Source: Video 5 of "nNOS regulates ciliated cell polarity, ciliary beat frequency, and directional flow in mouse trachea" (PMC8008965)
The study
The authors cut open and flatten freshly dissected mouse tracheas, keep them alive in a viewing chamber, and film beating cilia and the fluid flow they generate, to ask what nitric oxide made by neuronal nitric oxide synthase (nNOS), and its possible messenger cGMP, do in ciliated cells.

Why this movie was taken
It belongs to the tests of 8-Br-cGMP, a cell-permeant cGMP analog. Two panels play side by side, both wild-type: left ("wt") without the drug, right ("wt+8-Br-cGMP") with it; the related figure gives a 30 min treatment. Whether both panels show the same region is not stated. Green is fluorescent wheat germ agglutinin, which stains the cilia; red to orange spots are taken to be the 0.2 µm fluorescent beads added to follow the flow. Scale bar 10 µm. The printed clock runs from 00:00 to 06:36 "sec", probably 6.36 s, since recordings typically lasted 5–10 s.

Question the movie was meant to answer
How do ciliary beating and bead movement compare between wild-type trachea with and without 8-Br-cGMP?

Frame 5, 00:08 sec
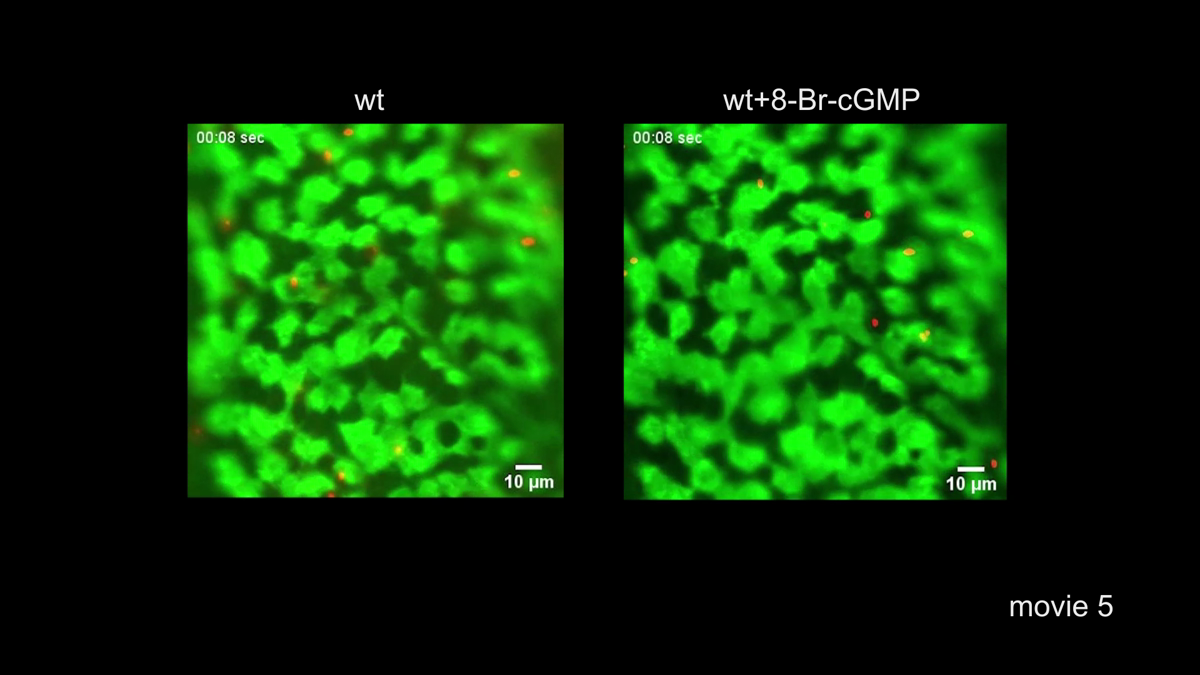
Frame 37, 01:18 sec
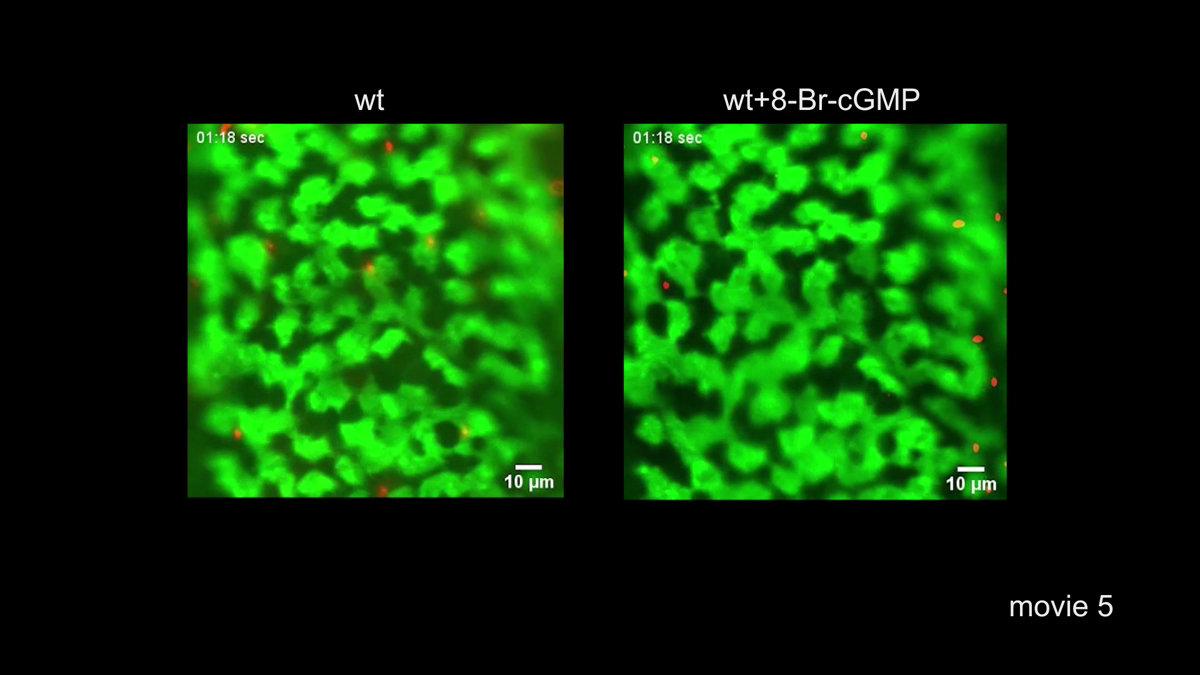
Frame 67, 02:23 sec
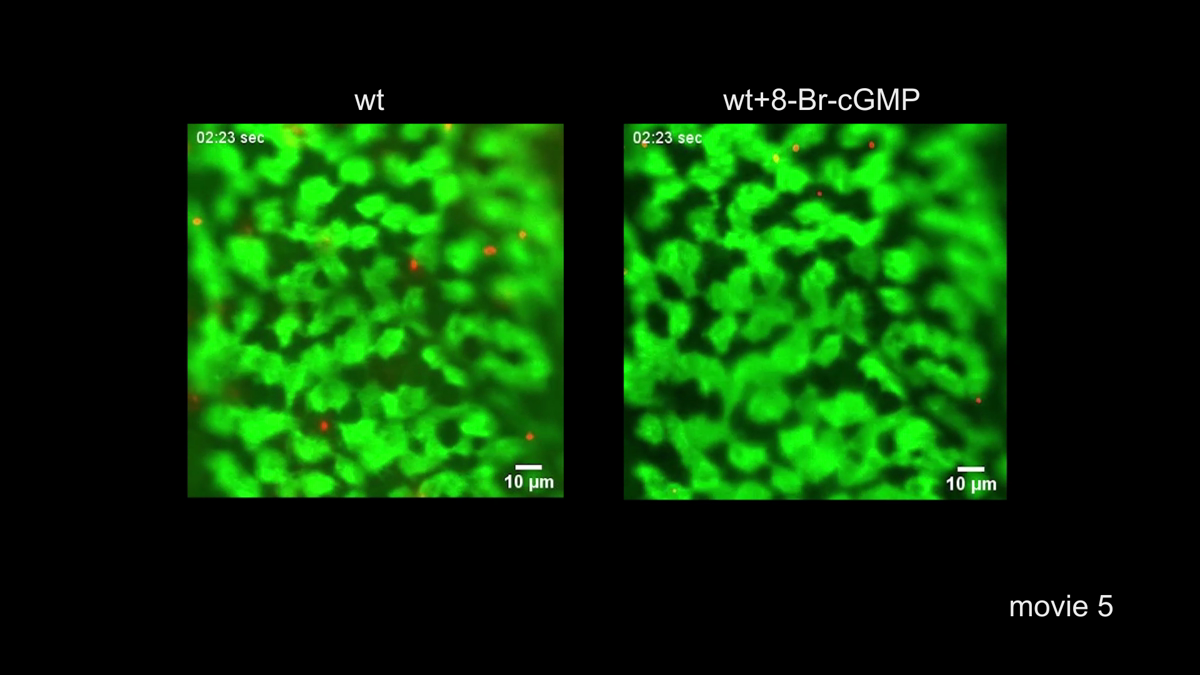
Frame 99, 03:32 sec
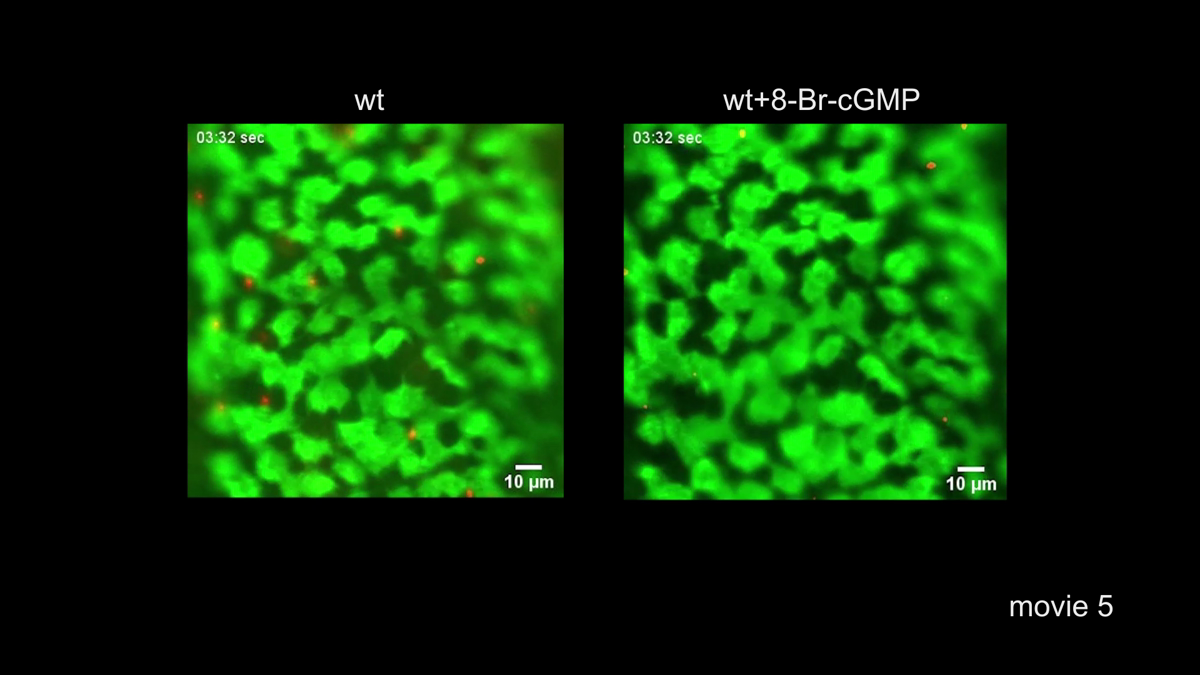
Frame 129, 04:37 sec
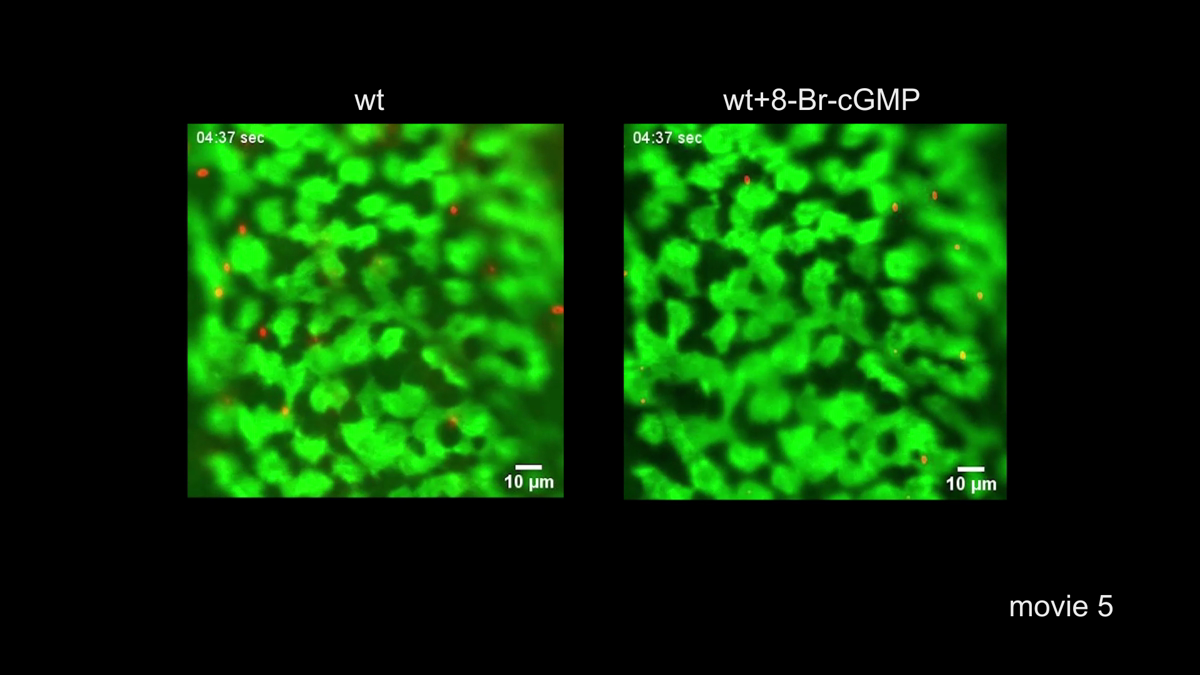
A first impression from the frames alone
A slow-beating subset of untreated cells joins the common rhythm with 8-Br-cGMP. In the measurements carried in the notes, about a quarter of untreated patches beat below 5.5 Hz (clock read as hundredths), against about 2% of treated patches. One untreated cell takes about eleven frames per cycle; the same cell takes about four with the drug. The tuft map matches, so probably the same cells were filmed twice. Elsewhere, NO-cGMP signalling through PKG can stimulate airway cilia. My inference is that a subset of cells has low cGMP tone, and the drug recruits these laggards more than it speeds every cell. Alternatives are recovery with time, warming, washing or mechanical stimulation by the solution change.

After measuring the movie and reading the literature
CGMP analog recording: slow cells gain most
In one patch of normal mouse windpipe filmed twice, without and with a cGMP analog, all 17 measurable slow-beating cells were faster in the second recording (15 of them clearly out of the slow range), while only 1 of the 6 fastest cells was faster; whether the drug itself caused this cannot be told from one field with no dummy treatment.

What is missing comes first. There is one wild-type field, no vehicle or time-only recording, and no measure of NO or cGMP in any cell. The change between the two recordings can be described; its cause cannot be settled.

In the untreated panel neighbouring tufts beat steadily at rates from about 2 to 10 Hz. Of 42 cells with a clear beat in both panels (of 77 outlined), 17 beat below 4.5 Hz. These slow cells are not faint: their cycles are large and regular, and slow and fast areas match in brightness and amplitude.

The treated panel shows the same cells (registration r = 0.92; Fig 8a/8d). All 17 slow cells are faster there, from a median of 3.4 to 7.05 Hz, although 2 of 42 cells remain below 4.5 Hz. All 19 cells between 4.5 and 7.5 Hz also rise, by less. Of the 6 fastest, 1 rises. Over 2025 paired blocks the gain falls from 2.56-fold in the slowest fifth to 0.96 in the fastest, and the CV from 0.40 to 0.17. Aliasing, shake, compression and regression to the mean do not account for this. The clock counts in base 60, but with 65 fps the first reader's frequencies are only about 4% low.

'Joining the common rhythm' is right for rate and unsupported for phase: neighbours gain no extra local phase-locking.

The best guess is that the analog raises beating most where it is low. Slow fields after ODQ or loss of nNOS agree with this. Several results limit it. The field is slower than the paper's stated wild type, 9.8 +/- 0.84 Hz, so slow cells may be run down. Only 1 of 2 other wild-type panels has a clear slow minority, 5 of 75 patches. The two KO same-field pairs narrow too, but their paired frequencies are uncorrelated, V7 shakes at 7.2 Hz, and most V2 patches stay slow with NOC7. Other panels hold 9-12 Hz cells, so 7-8 Hz is no general ceiling. Slow cells are not significantly clustered, and two distinct classes are not established.

The paper reports the mean wild-type rise, and per-cell rescue in the mutant (Figs 7, 8). What remains new is the slow wild-type minority in this field and its larger gain, which I did not find in a limited search.

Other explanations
1. Slow cells are run down or damaged and the drug, or the medium change, revives them (0.35 as the cause of slowness). For: field median 6.0 Hz against the paper's wild type 9.8 +/- 0.84 Hz; unperfused explants stop in minutes. Against: slow tufts have equal brightness and large regular beats. Not excluded.
2. Time, washing or mechanical stimulation (0.25). No vehicle recording. The delay is unclear: Fig 7's legend gives 30 min for Video 5, Fig 8 shows the same field with 5-10 s stated for its heat maps. Not excluded.
3. Warming (0.05). Uniform warming should raise all cells; 5 of the 6 fastest did not rise.
4. Hydrodynamic entrainment (0.05). No added local locking.
5. Sampling, focus, compression, shake (0.03). Checks. Focus differs slightly between panels but should not change frequency.
6. Regression to the mean (0.02) in movie 5: excluded by halves. It is NOT excluded for V2 and V7.

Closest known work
Nearest: PMC8008965 (source, opened). Same drug, tissue and cells; mean wild-type rise and rescue of slow or immotile KO cells. Left as new: only the slow wild-type minority in this field and the fall of gain with baseline.
PMC4588039 (opened by search terms): review of NO-sGC-cGMP-PKG control of CBF; passages returned do not cover cell-to-cell recruitment.
PMC2654158 (opened by search terms): mouse trachea mean CBF 8.9 to 17 Hz with serotonin, 23 Hz with ATP, so 7-9 Hz is not a mechanical maximum; no baseline analysis in the passages returned.
PMC9940908 (zebrafish cilia synchrony; listed, not opened).
Search was limited to open papers; baseline-dependent responses may be in print elsewhere.

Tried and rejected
Clock as hundredths (rejected). Aliasing. A global 7 Hz artefact as the common rhythm: phase uniformity 0.02-0.03 in movie 5; but V7 does have a 7.2 Hz shake. Added phase-locking (not found). Spatial clustering of slow patches: Moran 0.05, p = 0.067, not significant. Separate slow and fast classes: two classes beat one by about 10 BIC units in wt but also win in the treated panel, so not established. Baseline rank is partly kept (Spearman 0.47 across cells), but among cells above 5.5 Hz not significantly (0.36, p = 0.13). Same-field pairing of V6, V1 and V4 failed (r 0.18-0.32). A check failed and was redone as a check.

